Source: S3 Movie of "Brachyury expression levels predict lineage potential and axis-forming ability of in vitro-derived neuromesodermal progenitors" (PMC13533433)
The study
The authors made a mouse embryonic stem cell line (STR-KI) that reports on two transcription factors, SOX2 and TBXT (Brachyury), found together in neuromesodermal progenitors, cells that can form spinal cord or mesoderm. They use it to follow differentiation in culture and in gastruloids, stem cell aggregates that model body axis formation.

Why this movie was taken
It is the vehicle control (DMSO) for gastruloids treated with a WNT inhibitor (IWP-2) or a NOTCH inhibitor (LY411575). One STR-KI gastruloid, given a CHIR99021 (WNT activator) pulse from 48 to 72 h after aggregation, was placed in 10% Matrigel with DMSO at 96 h. Magenta: Sox2-mCherry, whole cell. Green: Tbxt-GFP, nuclear (H2B-tagged). Single panel. Opera Phenix microscope, 20x objective, one stack per hour for 24 h; the file has 24 frames. No clock or scale bar is visible; pixels were 0.89 µm at acquisition, but the movie may be rescaled. Whether it shows a projection or one plane is not stated.

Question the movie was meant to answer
Without inhibitor, what happens over about a day to the gastruloid's size and shape, and to the level and location of each reporter?

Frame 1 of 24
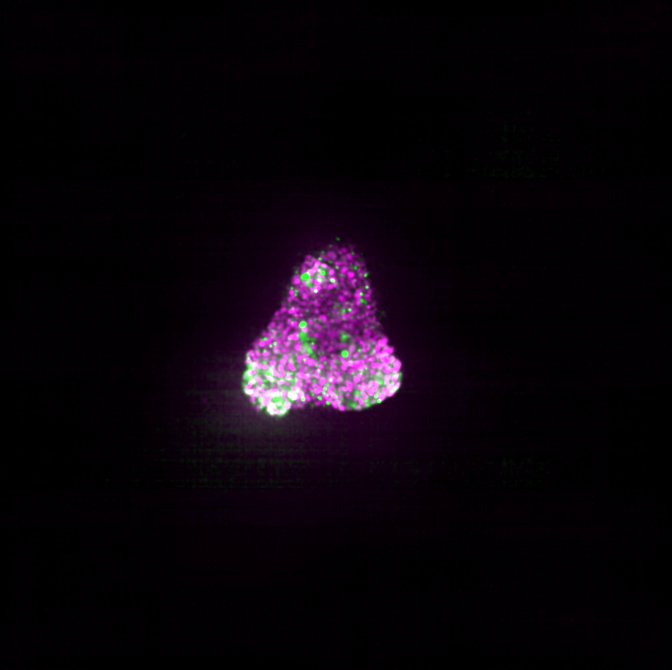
A gastruloid is a ball of mouse embryonic stem cells that a WNT pulse pushes into breaking symmetry. In other work, one pole then keeps a TBXT-expressing, tailbud-like population sustained by WNT and FGF signalling, which lengthens the axis while its progeny become spinal cord-like or mesodermal cells. Neuromesodermal progenitors there co-express SOX2, which favours neural fate, and TBXT, which favours mesoderm. This DMSO control shows what that population does when its own WNT and NOTCH signalling are left intact.

At about 96 h the gastruloid is already asymmetric. A companion bright-field movie, apparently of the same gastruloid, shows an egg-shaped body with one small protrusion, of which the fluorescent tissue fills only about 30%; this is probably one plane or a thin slab. In it, the tissue tapers at one end and bulges into two lobes at the other. Tbxt-GFP nuclei cluster in these lobes, most densely at the tip of one, so there are probably at least two posterior domains; free-floating gastruloids usually gather TBXT-positive cells into one (PMC13752376). Sox2-mCherry marks cells nearly everywhere and is also bright in the lobes, where the overlap fits double-positive progenitors. A smaller mixed patch lies near the tapered end. Isolated, intense GFP spots in the body may be stragglers or dying cells; because H2B-GFP is long-lived, they need not be transcribing Tbxt now.

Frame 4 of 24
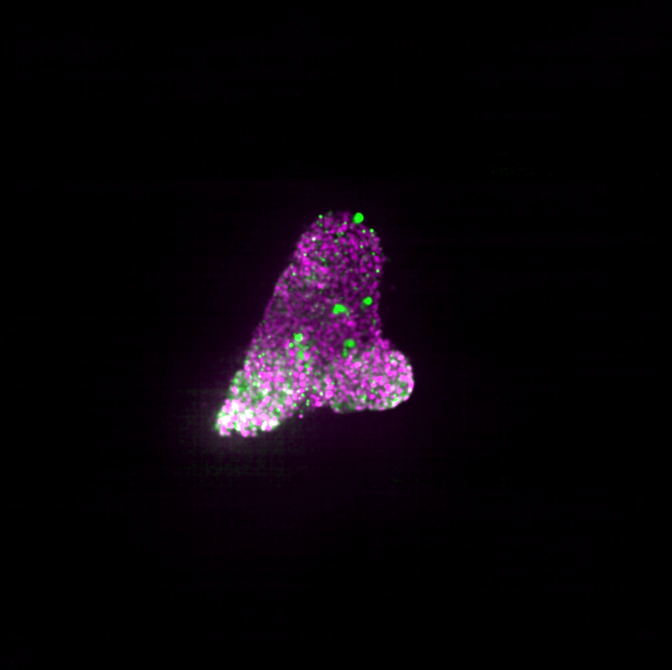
The stronger Tbxt-GFP lobe is drawing out into a tail-like tip while the other rounds into a bud with a sharper neck. Over about 3 h the fluorescent section lengthens by about 40%, but the bright-field outline of the whole body lengthens by only about a tenth. Much of the apparent elongation is therefore probably tissue settling or spreading into the imaged plane. The tail's own extension is real, since its tip also pushes out in bright field. Local WNT and FGF signalling probably sustains progenitors there, and cell rearrangement may help: gastruloids elongate even when cell division is largely arrested (PMC13756060).

The lobes already differ. The tail tip stays rich in both reporters, whereas the bud remains brighter than the trunk but loses some of each, leaving far fewer of its cells bright in both. Sox2-mCherry falls by about a quarter in the trunk, which fits downregulation as cells leave the progenitor zones, although a changing plane could add to it.

The mixed patch near the opposite, now blunter end disappears within an hour or two. That is too fast for stable H2B-GFP to decay, so its cells probably mixed or left the plane. The large GFP-only bodies that appear abruptly, one at the surface, look more like dying or extruded cells than new Tbxt expression.

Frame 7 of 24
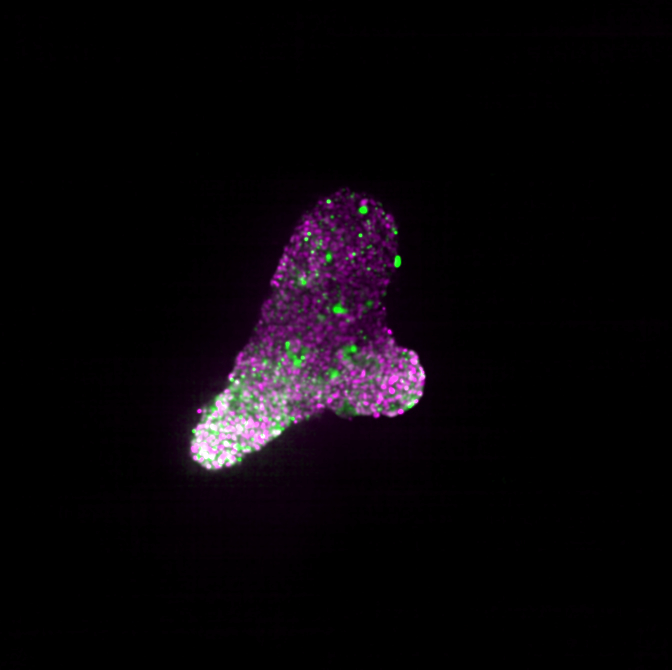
The tail-like outgrowth is pulling ahead of the side bud. Its tip advances every hour, two to three times as far as the bud's. The fluorescent section lengthens by roughly another fifth and the bright-field outline by about an eighth, so this elongation is partly real and partly tissue still entering the plane. The whole outline also enlarges, which narrowing alone would not do; growth or flattening must contribute. Further bulges now show in bright field beside and beyond the bud, outside this plane, so tail and bud are not the only outgrowths.

Cells strong in both reporters no longer form just a cap at the tip: they fill much of a longer, blunter tail, over an area about 40% larger. This fits an expanding progenitor pool maintained by WNT and FGF, but stable H2B-GFP could also mark recent descendants. At the tail's base, both signals fall toward the trunk, where Sox2-mCherry dims further, as expected if cells downregulate Sox2 after leaving the zone.

The bud stays richer in Sox2-mCherry than the trunk, but both its reporters continue a slow decline, perhaps because its posterior signalling is weaker. The intense GFP bodies shift and change shape without seeding a new domain, supporting dying or extruded cells.

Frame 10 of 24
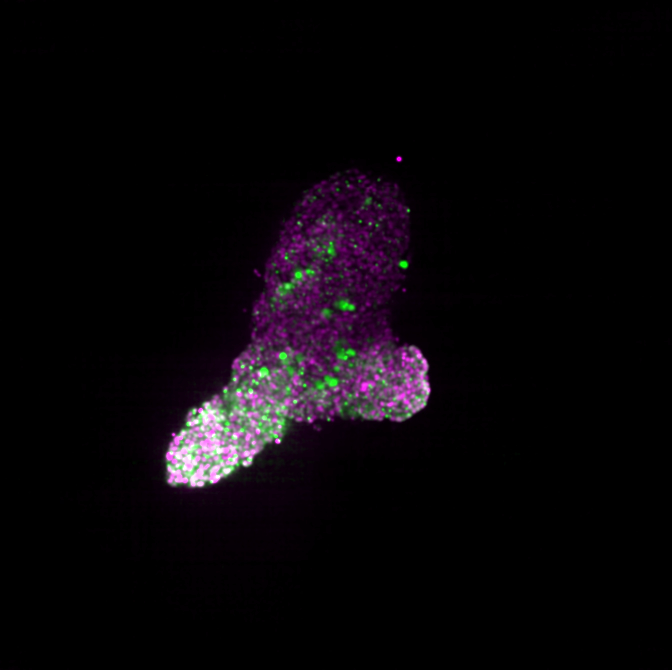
The tail-like outgrowth keeps extending while its progenitor-like cells stay at the end. Its tip advances about as far as in the previous interval, the opposite end also extends, and the section lengthens by roughly another sixth; in bright field the whole outline lengthens by about an eighth. The bud keeps its own slower pace, about a third of the tail's. The trunk section widens too, so narrowing alone cannot explain the elongation, and growth or spreading into the plane probably contributes.

The area bright in both reporters grows by about a sixth, no faster than the section lengthens, so the pool now looks more maintained than expanding. Behind it, an indented tail base leads into a longer zone of dimmer Sox2-mCherry and scattered Tbxt-GFP nuclei. Probably cells leaving the posterior domain lower Sox2 while retaining stable H2B-GFP, although mixing could also create this gradient.

Sox2-mCherry continues its steady fall in the bud as well as the trunk. Neural progenitors normally keep SOX2, so this fits weakening posterior signalling better than a bud becoming neural. Deeper position or bleaching could contribute, but the tail tip stays bright, so bleaching alone is unlikely.

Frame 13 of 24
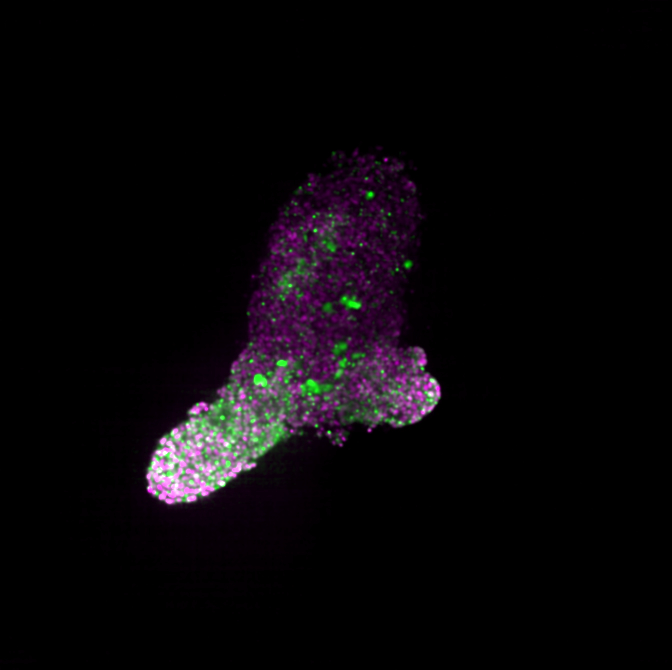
The tail is still extending, but its cells are becoming less uniformly double-positive. At the tip, Sox2-mCherry stays strong while Tbxt-GFP weakens relative to it, leaving fewer cells bright in both. Toward the base, Sox2-mCherry falls and Tbxt-GFP nuclei stand out more. I would therefore soften "maintained" to a persisting Sox2-rich tip with less even Tbxt-GFP. Basal cells may be moving toward mesoderm, or stable H2B-GFP may simply outlast their progenitor state; the tip could be tilting toward neural fate, but changed depth could also alter the ratio.

The section lengthens by about an eighth and the bright-field outline by about a tenth, with both ends advancing. A Sox2-rich shoulder falls behind the tip and becomes a small surface bulge, so the tail does not advance as one rigid block.

The bud grows little and narrows unevenly, keeping its strongest reporters at the outer edge. Cells protrude between bud and tail, where bright field shows elongated cells with thin processes, so migration into Matrigel is more likely than shedding alone. The opposite end becomes ragged, perhaps as adhesion loosens in the same way.

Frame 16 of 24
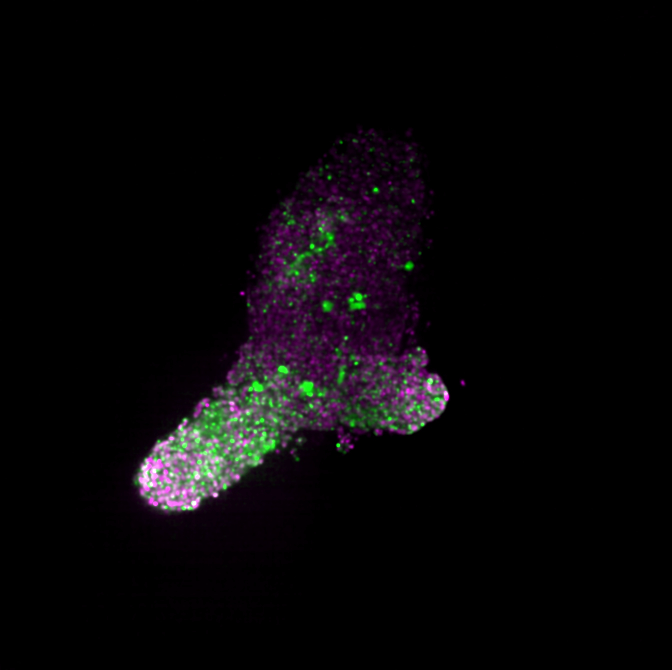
The tail's extension slows while its progenitor-like domain shrinks toward the tip. Over 3 h the tail tip advances only about a third as far as in the previous interval, and the section lengthens by about a twentieth. The whole body slows less: the opposite end keeps extending, sparser and fringed with loose cells, and out-of-plane tissue beneath the tail also grows in bright field.

Sox2-mCherry falls through the middle of the tail, leaving its strongest cells at the distal end, while separate Tbxt-GFP nuclei stand out from mid-tail to base, especially on the flank facing the bud. Cells probably lower Sox2 as they leave the tip, some perhaps toward mesoderm, with stable H2B-GFP marking their past. A waning pool could contribute to slower extension, but the movie cannot show cause. The tip also dims somewhat, so "persisting Sox2-rich tip" now applies to a smaller region.

The bud edges outward, still brightest at its outer margin, and loose cells appear beside the tail base. In the trunk, a diffuse Tbxt-GFP band already present at the start of this interval sharpens in place into a thin strand. It is probably a real group of cells aligning or coming into the plane, not a new patch of expression.

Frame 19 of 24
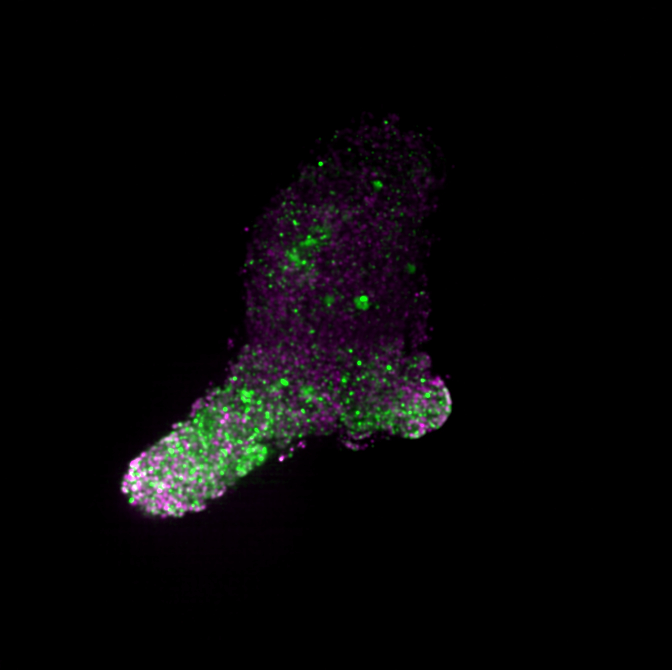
The progenitor-like domain keeps contracting while elongation continues at its recent slow pace. Over 3 h the section lengthens by about a fourteenth; the tail tip edges forward, and the opposite end extends as a still sparser fringe. The strongest Sox2-mCherry cells now form little more than a rim at the tip, with a mixed, dimmer population behind.

On the flank facing the bud, Tbxt-GFP nuclei gather into a compact, Sox2-poor lump, with a notch separating it from the tail base. Local sorting of mesoderm-biased cells could produce this, though stable H2B-GFP cannot show that they still transcribe Tbxt. Bright field shows an out-of-focus bulge close to this flank, so cells rising from another depth could also contribute.

The bud keeps its slow pace. Sox2-mCherry fades inside it but persists along its outer margin, leaving separate Tbxt-GFP nuclei more visible, much as in the tail.

Several large GFP bodies dim in place, consistent with dying cells being cleared or sinking out of focus. The trunk strand stays visible for another two hours, then loosens into clumps at the same place, which supports a persistent cell group.

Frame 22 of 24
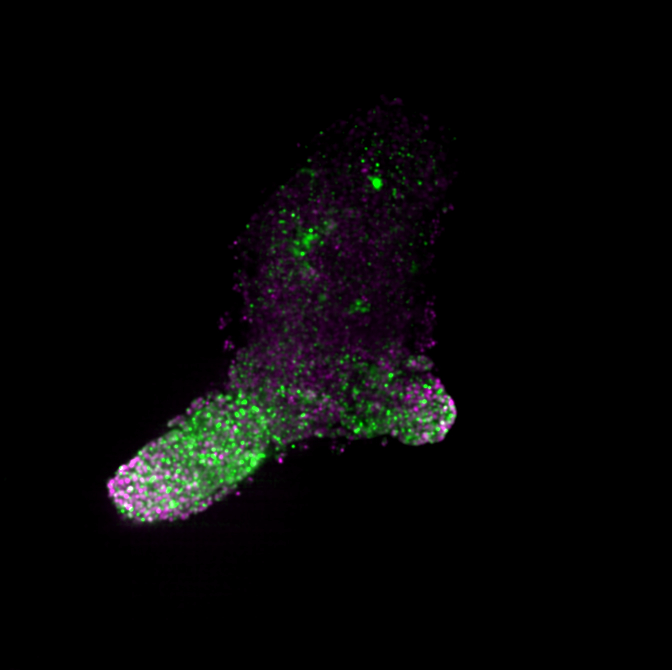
The tail is sorting into two zones along its length while elongation stays slow. Sox2-mCherry cells cluster at the distal end, many with little Tbxt-GFP, while the basal half fills with separate Tbxt-GFP nuclei and dimmer Sox2-mCherry. Double-positive cells are now scattered between them. Averaged over cells, Tbxt-GFP is nearly even along the tail, so the zoning comes mainly from Sox2. Probably basal cells lower Sox2, some toward mesoderm, while the tip tilts toward a SOX2-dominant state, but stable H2B-GFP cannot show that Tbxt is still on.

The compact flank lump does not separate: its outline flattens into the tail's smooth flank, but bright Tbxt-GFP nuclei stay gathered there. The cluster is thus persistent even though its shape changes.

The bud edges outward and rounds up, with Sox2-mCherry cells visible across its outer part again and Tbxt-GFP nuclei toward its neck. It thus resembles a small second tail, and its earlier interior fading may partly have been depth.

The section lengthens by about a fifteenth, as loose cells increase along the trunk flanks. One large trunk GFP body breaks up, consistent with a dying cell, while another brightens near the opposite end.

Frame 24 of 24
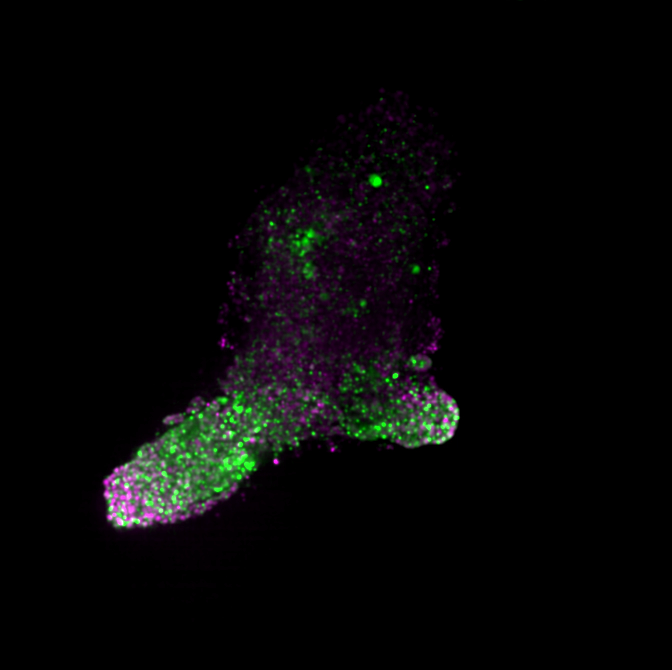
The gastruloid ends the day with the tail's two zones intact and its elongation nearly spent: over 2 h the section lengthens by about 4%, mostly as a blunter tip edges forward and the opposite fringe thins out, while the bright-field outline hardly changes. Sox2-mCherry cells with little Tbxt-GFP line the tip, mixed cells lie behind, and Tbxt-GFP nuclei stand out at the base mainly because Sox2-mCherry there is about a third as bright as at the tip; Tbxt-GFP itself is nearly even along the tail.

The bright Tbxt-GFP nuclei on the flank facing the bud crowd more tightly, beside a reopened notch. Local sorting of mesoderm-biased cells is plausible, although dying cells or a change in depth could also look like this. The bud keeps its matching, smaller pattern.

Over the day this control's whole outline lengthened about 1.8-fold in bright field; the fluorescent section lengthened nearly threefold because more tissue came into the plane. Sox2-mCherry fell in the trunk but persisted distally, while the initially mixed posterior pool became regional. That fits progenitors gradually resolving toward SOX2- or TBXT-biased states, but stable H2B-GFP and one gastruloid cannot establish fate, or WNT and NOTCH dependence.

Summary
In other work, a WNT pulse makes a gastruloid form a posterior, tailbud-like domain whose SOX2/TBXT progenitors support axis growth. This fluorescence movie probably shows one plane or thin slab: a companion bright-field movie, apparently of the same gastruloid, shows an egg-shaped body of which the lit section fills about 30% at the start and 60% at the end. The section began at about 96 h with two lobes rich in both reporters. Over the first 6 h one became a tail-like outgrowth and the other a side bud. The whole outline lengthened about 1.5-fold by 12 h and 1.8-fold by 23 h, enlarging as it did, so growth or flattening probably added to cell rearrangement. Tail extension slowed after 12 h.

Sox2-mCherry faded steadily in the trunk and more slowly in the bud, but stayed strong at the tail tip. In the tail, the area bright in both reporters grew until about 9–10 h, then shrank to a small fraction. By 21–23 h Sox2-mCherry dominated the tip, mixed cells lay behind it, and Tbxt-GFP nuclei stood out at the Sox2-poor base. Progenitors are probably resolving into SOX2- or TBXT-biased states, though stable H2B-GFP may mark past expression.

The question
The movie answers this partly. An egg-shaped body becomes a broad trunk with a tail and a side bud (frames 1, 7, 13, 24). Section length rises nearly threefold, but this overstates growth because tissue enters the plane; 1.8-fold in bright field is the better figure. Displayed Sox2-mCherry falls by more than four-fifths across the trunk and later in the basal tail, but only by about a fifth at the tail tip, so bleaching alone cannot explain the loss; depth may contribute. Tbxt-GFP stays concentrated in the outgrowths. It is strongest at the tail's end at frame 7, then drops there by over a third as it extends toward the base, becoming nearly even along the tail by frame 24, with a bright cluster on the bud-facing flank. True expression remains uncertain because of display saturation, depth and stable H2B-GFP. The single IWP-2 and LY411575 examples form no comparable narrow tail, but one gastruloid per condition cannot establish WNT or NOTCH dependence.

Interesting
1. Two posterior domains coexist in the plane, and bright field shows further bulges outside it. Free-floating gastruloids normally consolidate one TBXT pole, whereas adhesion to laminin leaves several (PMC13752376), so the poles here may have failed to merge, or the tail may outcompete the bud. Confidence is high for two outgrowths, low for either cause. Test: image whole volumes from before Matrigel, then ablate the tail and see whether the bud elongates, using a live WNT reporter.

2. Tbxt-GFP nuclei gather on the tail's bud-facing flank and stay there as its outline flattens and indents again (frames 19–24). They may be mesoderm-biased cells sorting to one side, dying cells, or cells rising from a nearby bulge. Confidence is moderate for the cluster, low for identity. Test: track cells in 3D, then stain for TBX6, SOX2 and cleaved caspase-3, with Tbxt RNA to detect current transcription.

3. A Sox2-poor Tbxt-GFP band persists in the trunk, sharpening into a strand and then clumps (frames 13, 16, 19, 24). The IWP-2 and LY411575 examples also develop Tbxt-GFP clusters away from the posterior margin, so it may not depend on the tail. It could be notochord- or endoderm-related: in gastruloids, E-cadherin-positive islands expressing FOXA2 and SOX17 lie among TBXT cells (PMC9033300). Or it could be descendants retaining H2B-GFP. Confidence in identity is low. Test: stain for FOXA2, NOTO and SOX17, and trace the lineage.

